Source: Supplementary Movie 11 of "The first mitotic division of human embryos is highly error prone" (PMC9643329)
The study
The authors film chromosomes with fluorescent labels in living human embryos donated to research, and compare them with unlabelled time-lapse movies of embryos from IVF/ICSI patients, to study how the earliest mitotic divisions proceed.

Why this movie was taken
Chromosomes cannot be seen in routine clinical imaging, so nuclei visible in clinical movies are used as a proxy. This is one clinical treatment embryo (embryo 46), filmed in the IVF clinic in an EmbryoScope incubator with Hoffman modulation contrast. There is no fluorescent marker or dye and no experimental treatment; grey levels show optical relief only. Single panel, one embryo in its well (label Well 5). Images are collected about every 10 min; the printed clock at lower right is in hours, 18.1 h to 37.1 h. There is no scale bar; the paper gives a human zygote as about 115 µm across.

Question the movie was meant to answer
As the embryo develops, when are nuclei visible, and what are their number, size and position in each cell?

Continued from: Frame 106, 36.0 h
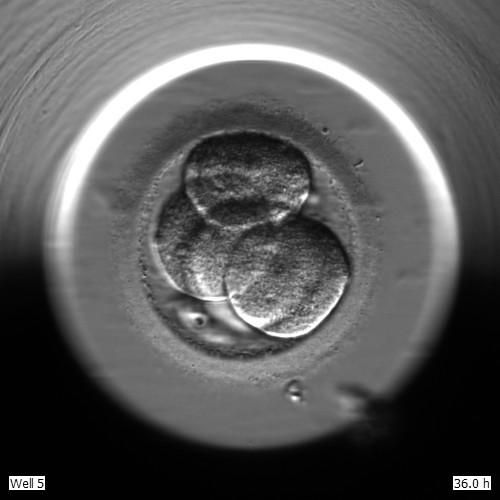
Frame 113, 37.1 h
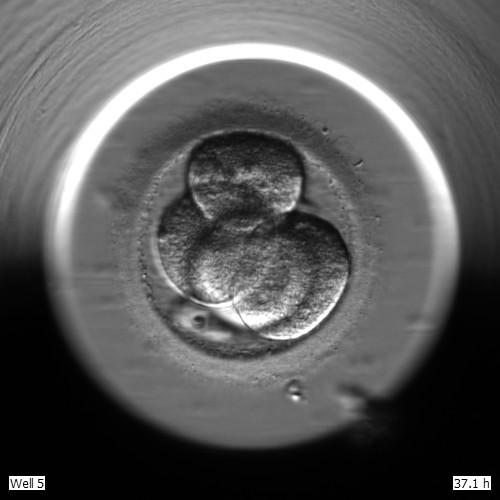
The embryo is settling into a compact four-cell arrangement, probably tetrahedral, with one blastomere stacked behind or in front of the others. From about 36.3 h, the curved edge in the broader lobe gains a matching arc in the cell at the cleft, and by 37.1 h the two outline a rounded body similar in size to the other blastomeres. The fourth cell therefore spans both lobes rather than lying only within the broader one, and a cortical fold is now an unlikely explanation. The cleft cell's rim across its neighbour fades over the same period, probably as the cells slide and their contacts change.

The far daughter gradually narrows and becomes taller, sharpening its clefts, as continued cortical actomyosin tension or rotation could cause. No new furrow forms.

About two hours after the last furrow, nuclei have probably reformed, but none has a clear envelope. Stacked, granular cytoplasm and focus leave their number, size and position unreadable, so their absence here says nothing about segregation errors.

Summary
The human zygote divides without growing, halving a large cell while each division must rebuild one nucleus per daughter. From 18.1 h two pronuclei lay against each other near the cell centre. They disappeared between 19.8 and 20.3 h, when CDK1 activity probably dismantled their envelopes. The first furrow cut the cell between 22.3 and 22.5 h, about two hours later, so spindle assembly and anaphase must have happened in that gap, unseen. The two blastomeres blebbed and shifted until about 26 h, then stayed quiet in interphase while faint nuclei became visible where they overlap. The nucleus-like area in the clump-free cell vanished at 31.6–31.8 h and that cell appeared to cleave at 33.5–33.6 h; the area assigned to its partner vanished at 33.0–33.1 h and the partner probably cleaved at 34.8–35.0 h. The cells then relaxed, rounded and slid into a compact, probably tetrahedral, four-cell cluster by 37.1 h. Actomyosin rings and changing cortical tension would explain the furrows and reshaping, but no molecule was imaged. Overlap makes the three-cell stage and the exact order of the second divisions less certain than the first cleavage.

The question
The movie answers it well for the zygote, tentatively for the two-cell stage and not for four cells. From 18.1 to 19.8 h the zygote holds two touching pronuclei, each about 25 µm across, near its centre; one is almost lost at 20.0 h, the other by 20.1–20.3 h, and none is seen from 20.5 h until cleavage. In the two-cell stage, rounded areas shaded like the pronuclei emerge in the overlap from about 25.6 h and are steady from 26.6 h. One, about 25 µm across, lies near the centre of the clump-free cell until 31.6 h. Nearer the centre of the clump-side cell lie one of about 20 µm, until 33.0 h, and beside it a small one of about 10–13 µm, separate from about 27.7 h and lost from about 31.8 h. The best reading is one nucleus in one cell and a main nucleus with a micronucleus in the other, agreeing with the study's own listing of this embryo as forming micronuclei above 10 µm at the two-cell stage. Envelopes are faint and the small nucleus cannot be assigned to a cell with certainty. In the four-cell stage, to 37.1 h, overlap and granular cytoplasm leave nuclei unreadable. A segregation error at the first mitosis is likely, but chromosomes were not seen.

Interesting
1. The bright clumps ended up outside the cells, and the partner's furrow at 34.8 h opened facing them. If they are polar bodies, that division may be oriented by the animal pole. The extracellular position is fairly secure; identity and alignment are not. Three-dimensional imaging with DNA and membrane labels across many embryos would test this.

2. Beads beside the clefts mostly cleared by about 26.1 h, but a row of rounded bodies that began as thread-like projections at 23.0 h stayed against the clump-free cell until about 33.3 h. Some blebs may be retracted while others persist as fragments in the groove between the cells. Fragments and micronuclei are linked in other embryos (PMC10875028), but nothing here shows DNA in these bodies. Membrane and DNA labels in donated embryos would test it.

3. Nuclear areas vanished about 1.3 h apart, and furrows followed 1.7–1.8 h later in both cells. The stagger therefore seems to arise before mitotic entry, not from one slow spindle. The later cell may be the one carrying the micronucleus, so delayed replication or a damage checkpoint is a possible cause, though a guess from one embryo. Labelled chromosomes and replication markers in many embryos would test it.

